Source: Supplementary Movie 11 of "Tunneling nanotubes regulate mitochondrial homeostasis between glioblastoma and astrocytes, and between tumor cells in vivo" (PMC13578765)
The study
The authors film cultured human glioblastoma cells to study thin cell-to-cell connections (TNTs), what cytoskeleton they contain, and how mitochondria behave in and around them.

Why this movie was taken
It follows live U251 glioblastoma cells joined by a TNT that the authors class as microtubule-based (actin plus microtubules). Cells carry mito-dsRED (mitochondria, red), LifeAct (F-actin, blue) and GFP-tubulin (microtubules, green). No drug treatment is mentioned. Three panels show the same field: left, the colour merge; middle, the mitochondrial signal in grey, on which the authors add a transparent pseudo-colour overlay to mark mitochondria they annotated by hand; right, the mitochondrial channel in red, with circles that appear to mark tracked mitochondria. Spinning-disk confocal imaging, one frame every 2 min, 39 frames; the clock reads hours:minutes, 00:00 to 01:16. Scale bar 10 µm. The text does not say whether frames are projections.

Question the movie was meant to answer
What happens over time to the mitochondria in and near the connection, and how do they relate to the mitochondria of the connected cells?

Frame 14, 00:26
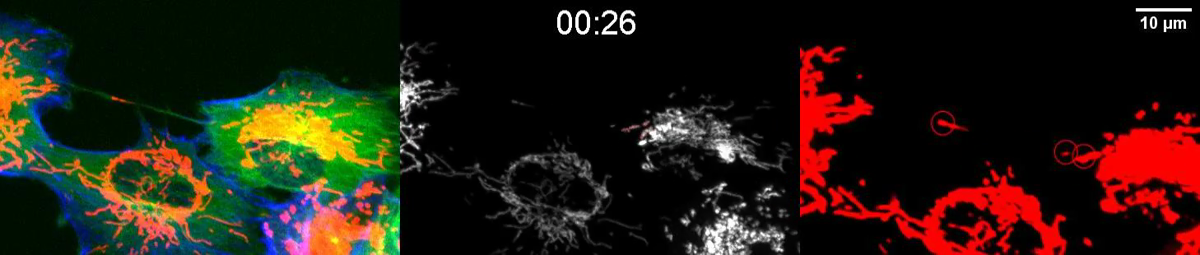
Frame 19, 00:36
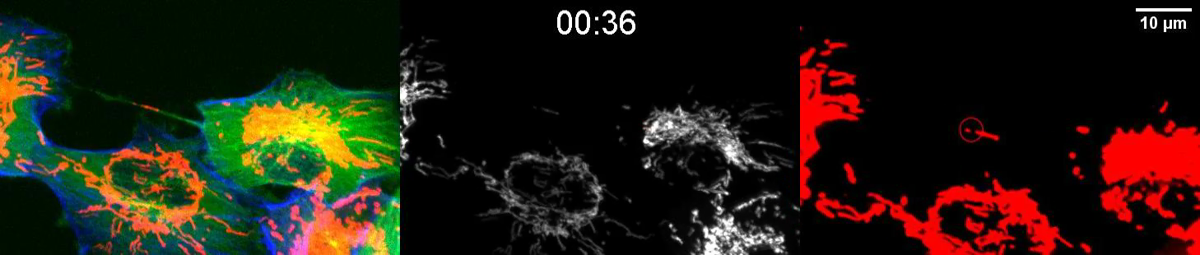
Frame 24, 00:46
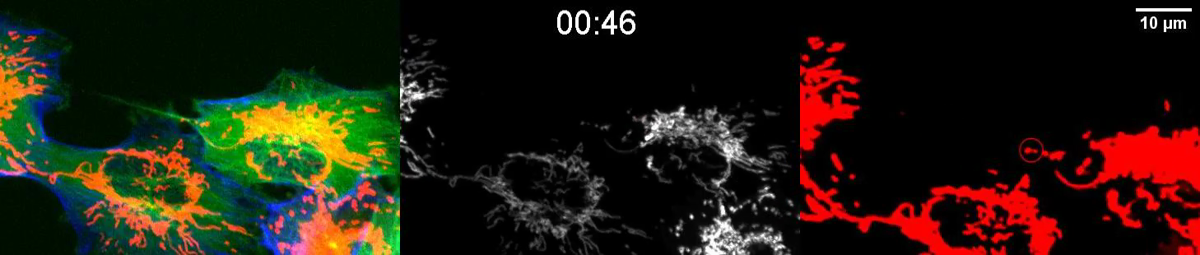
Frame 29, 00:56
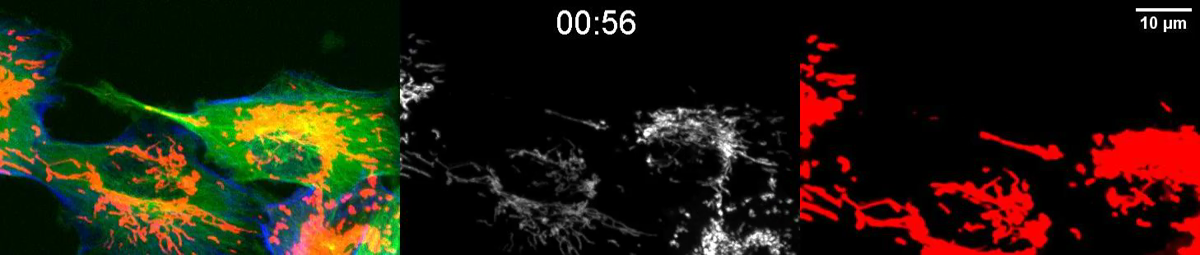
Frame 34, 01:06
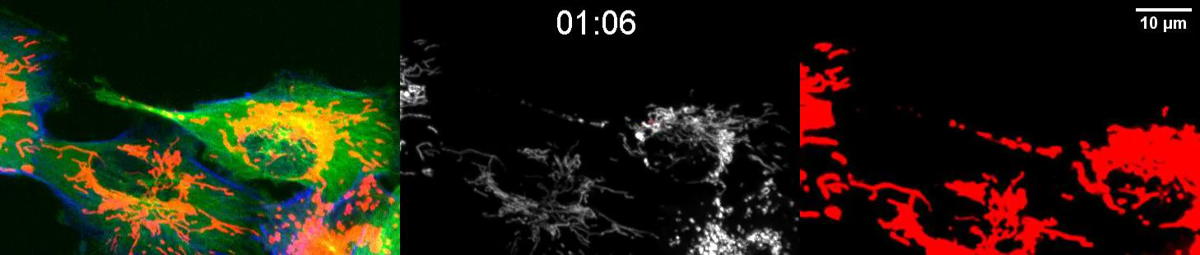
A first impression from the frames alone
A stationary mitochondrial dot seems to be captured by a rod, released at the same place, then touched by a tubule from the other side. Frames: a round mitochondrial dot appears at almost one fixed place by 00:20 and stays there through 00:34. A rod sheds from the first cell's network, and by 00:36 it lies across that place and the dot is no longer separate. As the rod draws back at about 00:44-00:46, a dot is again visible close to the same place, and one is seen there in most later frames. Around 01:02-01:06 the rod's end, the dot and the tip of a long tubule from the third cell's network nearly line up, then separate. Inference: an anchored mitochondrion could be a repeated docking site, with kiss-and-run-like contacts, and this may sit where two cells adjoin. Established: transient mitochondrial fusion and cortical or ER tethering are known. The notes mention the rod and the tubule but not the fixed dot or its apparent loss and return. Overlap below resolution, or a different dot appearing later, could look the same, and the cell owning each piece is unclear.

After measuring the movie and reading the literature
Small mitochondrial dot twice covered by a rod
In one place in one movie, a tiny piece of mitochondrion twice became indistinguishable from the end of a passing rod and a dot came back once, without getting brighter, so neither fusion nor a special docking site is shown.

The tests that would decide between fusion and overlap, a z-stack and a photoactivated matrix label, cannot be run on this movie. What follows rests on one site, two coverings and one return.

The dot itself is real. A small spot of mitochondrial signal lies by the concave, actin-lined edge where the left cell's margin meets the arm of the lower cell. It is separate in all 8 frames 11-18 and all 14 frames 24-37, in all three panels.

It may have a visible birth. In frame 10 a thin tubule with a brighter tip reaches out from the left cell's network; two minutes later the tubule is gone and the dot lies about 1.5 µm from that tip, equally bright. This resembles tail-autotomy fission, but is one event across one interval.

"Stationary" is too strong. The dot wandered 2.6 by 1.8 µm and was no steadier relative to the cell edges. Three other long-lived dots stayed about as still, so nothing calls for an anchor.

The rod encounter is partly as described. In frames 19-22 the rod's end covers the site, with a dim shoulder in two of the four frames. But in frame 23 the rod has moved off and the site is empty; a dot returns only in frame 24, near the rod's last tip position. It may have ridden along and parted, been newly pinched off, or be another dot. A second rod covers the site in frames 38-39, and the movie ends before any release. The bulge then is far brighter than the dot had been.

Mixing is not shown. The dot was dimmer afterwards (374 against 496, more than bleaching explains), though the rod's peak was about three times higher. The combined signal was 10-19% below rod plus dot, which counts against plain overlap, but the rod alone varied more than that. The dot is near or below resolution, so fusion is not excluded either. The neighbour's tubule came within about 1 µm and stayed separated by a clear dip in 3 of 3 frames.

The source paper follows nanotube mitochondria; Supplementary Fig. 3C shows this field with its arrows elsewhere, and the authors concede that one colour prevents a mixing measurement. Main Fig. 2 could not be opened. Fusion followed by fission is long known and common, and recurrent fission-fusion nodes are published. None of five other movies gave a repeat, a weak negative.

Verdict: the dot and its loss and return are real; the docking-site and kiss-and-run readings are unsupported, though brief fusion remains possible.

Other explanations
1. Real transient fusion and later fission, including a new dot pinched from the rod tip (about 30%). For: empty site in frame 23, return near the rod's tip, rod sum 4924 to 3515 between frames 23 and 24. Against: no dot gain; rod sum varies this much anyway. The dot's intensity cannot exclude fusion, since it is near or below the resolution limit.
2. An unrelated dot that arrived by frame 24 (about 20%). For: five-frame gap, 1.2 µm shift, dimmer, about 16 small objects per frame in the field. Against: similar peak and place.
3. A special anchored docking site between two cells (about 5%). For: two coverings at nearly one place. Against: wander of 2.6 µm, other dots equally still, no edge locking, tubule never joins (0 of 3 frames).
4. Display or compression artefact (<3%, included in none of the above): the dot is in all three panels, unsaturated.

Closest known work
Nearest: PMC3359327 (opened, passages), fusion followed by fission ("kiss and run") and three other paired patterns, common in HeLa and MEF cells. Same: objects join and part. Differs: it images faster and checks matrix mixing with photoactivatable GFP. Left as new here: only one further, unproven instance in U251 cells.
PMC10998583 (opened, passages): tail-autotomy fission, a thin tubule protrudes and disconnects; like frames 10-11, but with outer-membrane label and faster imaging.
PMC3981180 (opened, passages): contiguous mitochondria couple without matrix exchange; pH and potential measured.
PMC9725753 (opened, passages): fission and fusion recur at ER-defined nodes; ER and machinery labelled, which is absent here.
PMC4705540 (search abstract only): stationary and moving axonal mitochondria fuse and divide. PMC7478960 (search abstract only): mitochondrial dynamic tubulation. A search for junction-tethered mitochondria returned nothing relevant.

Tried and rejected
Strict fixedness: rejected, 2.6 x 1.8 µm wander. Locking to the cell edge: not shown. Content gain by the dot: none. Simple additive overlap: signal 10-19% below prediction, within rod variation. Axial rod profiles to tell fusion from apposition: too noisy. Joining to the third cell's tubule: 0 of 3 frames. Saturation and frozen frames: none that explain it. Whole-image actin shift up to 10 px is uncorrected and may be cell movement. Recurrence elsewhere: 0 of 5 movies, weak.

